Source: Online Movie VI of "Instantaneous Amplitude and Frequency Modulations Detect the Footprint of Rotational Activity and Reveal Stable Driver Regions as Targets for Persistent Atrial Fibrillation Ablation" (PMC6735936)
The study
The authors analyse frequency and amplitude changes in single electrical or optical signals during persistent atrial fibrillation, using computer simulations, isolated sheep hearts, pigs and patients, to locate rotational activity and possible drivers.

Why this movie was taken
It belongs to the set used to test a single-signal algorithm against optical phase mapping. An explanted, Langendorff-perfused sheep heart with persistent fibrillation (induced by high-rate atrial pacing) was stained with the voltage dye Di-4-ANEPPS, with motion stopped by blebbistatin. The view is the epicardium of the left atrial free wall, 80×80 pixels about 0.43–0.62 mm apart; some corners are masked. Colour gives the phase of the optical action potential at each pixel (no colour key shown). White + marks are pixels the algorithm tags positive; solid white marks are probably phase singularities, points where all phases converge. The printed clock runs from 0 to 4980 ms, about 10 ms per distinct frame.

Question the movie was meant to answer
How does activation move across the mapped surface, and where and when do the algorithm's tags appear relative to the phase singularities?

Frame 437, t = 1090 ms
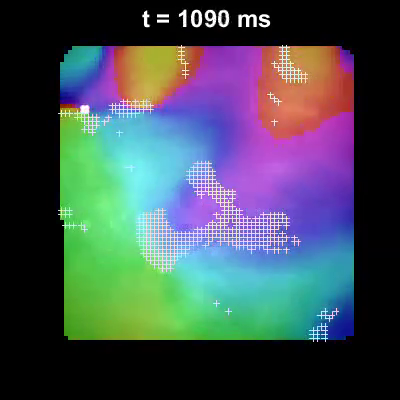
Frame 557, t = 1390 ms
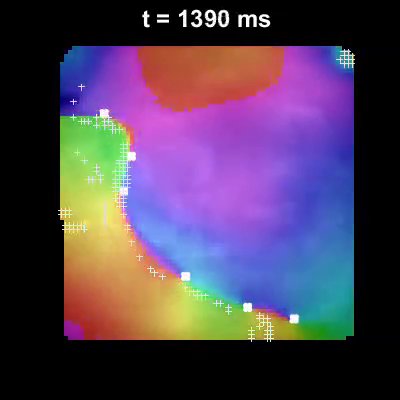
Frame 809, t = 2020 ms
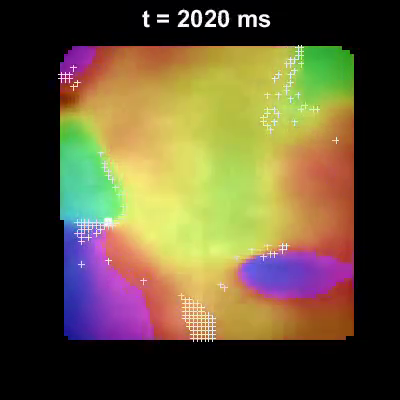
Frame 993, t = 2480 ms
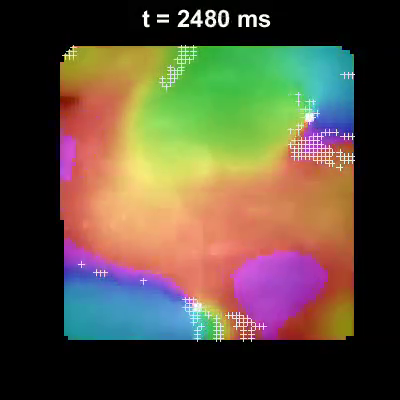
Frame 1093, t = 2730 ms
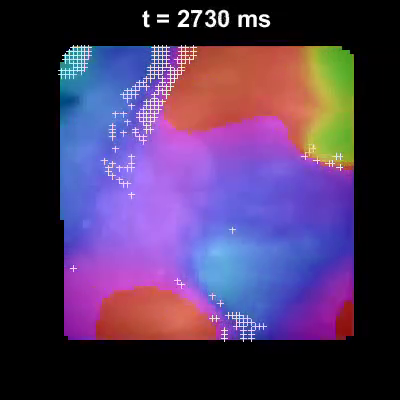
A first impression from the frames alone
Patches of atrium lag progressively, drop one beat against their neighbours (4:3 or 5:4) and rejoin smoothly. The notes count three activations against four beside the arc and in the wedge, and four against five in the lower lateral tissue. In each case the lag grows beat by beat, passes half a cycle while singularities line the border, and ends as a small lead with a smooth gradient. Wenckebach conduction is well known for paced tissue near its refractory limit. Repeated episodes moving between patches of a fibrillating sheet would offer a way to create pivots without a rotor. The ratio and mechanism are inferred from phase alone.

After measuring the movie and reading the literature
Neighbouring atrial patches lose a beat without pausing
In one fibrillating sheep atrium, two patches of muscle fell one whole beat behind their faster neighbours and rejoined slightly ahead with no pause, which does not fit the classic skipped-beat (Wenckebach) pattern as the whole account; what activated them instead was not seen.

Not testable here: raw voltage on each side, small deflections at the dropped beat, and pacing. So the cause stays open. The wedge failed the progressive-lag test.

The question was whether patches of fibrillating sheep left atrium fall behind, drop a beat and rejoin as in Wenckebach conduction. Of three named episodes, one fits the description, one partly and one does not. In lower lateral tissue four beats face five above, in 300 of 300 pixel pairs, with lag growing 49, 65, 88, 115 ms. Beside the arc the lost beat appears in 234 of 300 pairs, but the lag jumps 69 ms in one beat after an early central activation. In the wedge the lag does not grow and the slip coincides with poor phase coherence.

Wenckebach block should leave a pause, then a short positive delay. In the lower lateral and arc episodes, 0 of 160 and 0 of 162 pixels show a pause of even 1.25 times the median, and the slow patch then leads by a median 23 and 22 ms in 300 of 300 pairs each. Simulated Wenckebach signals give pauses of 1.32-1.71 and delays of 7-46 ms. These counts are repeat readings of two events. In the wedge, 5 of 56 pixels pause and the lead is small, so no conclusion is drawn.

Within the lower lateral patch the apparent direction turns from the border direction to upward by 2729-2900 ms; beside the arc it also turns. That suggests another entry route, but the near-synchronous beats make direction weak, and border-side driving returns at 3069 ms. Growing delay followed by capture from elsewhere remains a real rival (about 0.2).

I favour local rate dissociation with a phase slip for those two episodes. Slips occur in all four other movies opened, but 7-25% of the slow ones carry pauses, and 36% in this movie, so the claim is not extended beyond two events and true Wenckebach elsewhere is open.

The paper ties this movie, evidently Movie VII, only to Figure 4C, which treats a different, upper-right event; the Online Figure IV pages show single-pixel traces from other movies. Lost beats at frequency-domain borders in sheep atria are established (PMC3465829), as are singularities along block lines (PMC8494009). What is left is the timing: no pause, then a small lead, in two slips.

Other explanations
1. Classical Wenckebach across the border. For: growing lower-lateral lag and 5:4 count, early direction away from the border. Against: no pause and a lead after the slip in 2/2 testable episodes, whereas simulation keeps a 7-46 ms positive delay; the arc lag jumps; the wedge lag does not grow. About 0.1 for lower lateral and arc; not excluded for other slips in these movies.

2. Hybrid: Wenckebach-like delay, then capture of the patch from elsewhere before the pause. For: lower-lateral order of lags and directions; border-side driving returns at 3069 ms. Against: nothing decisive. About 0.2 lower lateral, 0.1 arc.

3. Phase, filtering or missed-upstroke artefact. For: 431/528 block-level slips are incoherent; the wedge slip coincides with a coherence dip; the paper's own traces show low-amplitude fast deflections near singularities. Against: 300/300 pair count in lower lateral, agreement across phase levels. About 0.05 lower lateral, 0.15 arc, 0.4 wedge.

4. An early or extra beat on the fast side starts the slip. For: 108 ms cycle at the arc, 84-113 ms at the wedge. Against: no comparably short cycle in lower lateral (minimum about 138 ms). May be the trigger at the arc; compatible with dissociation.

5. Rotor pivoting at the border. Singularities are scattered along the border line by eye; rotation was not measured.

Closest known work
NEAREST OPENED: PMC3465829, review of frequency mapping: in isolated sheep atria, tissue unable to follow 1:1 produces wave breakdown, complex block and well-demarcated frequency domains (citing Mandapati 2000, Berenfeld 2002). Same: adjacent sheep atrial patches at different rates with lost beats. Left as new: the timing of two slips, no pause and a lead on rejoining.

PMC8494009 (opened): in rabbit ventricular tachycardia nearly all singularities lie on phase-defect (block) lines, and those lines last longer than the singularities. Same: singularities along a block-like border. Differs: ventricle, no beat slips.

PMC4935945 (opened): simulated 2:1 'dynamical Wenckebach' block at a heterogeneity. Differs: simulation, fixed ratio.

PMC4850202 (opened): review listing longitudinal dissociation (Allessie 2010) and fibrillatory conduction in optical mapping.

PMC13705599 (abstract only): phase defects cause false rotor detections.

Leads from memory, not opened: Zaitsev 2000; Samie 2001 on Wenckebach-like conduction at ventricular frequency-domain borders.

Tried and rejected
Pause test at the phase foot: repeated simulated Wenckebach blurred to 1.06-1.13 there, so that level alone has no power; a second level near mid-upstroke and single-episode simulations were added. Minimum post-slip phase difference: simulated Wenckebach also went negative (-0.09 to -0.26 cycle), so beat-time lag was used. First wedge region: corrupted by a singularity at 3500 ms. The census counts overlapping block pairs, so it is not used as an event count. The simulations are single-site signals of my own design, without the paper's spatial filter.

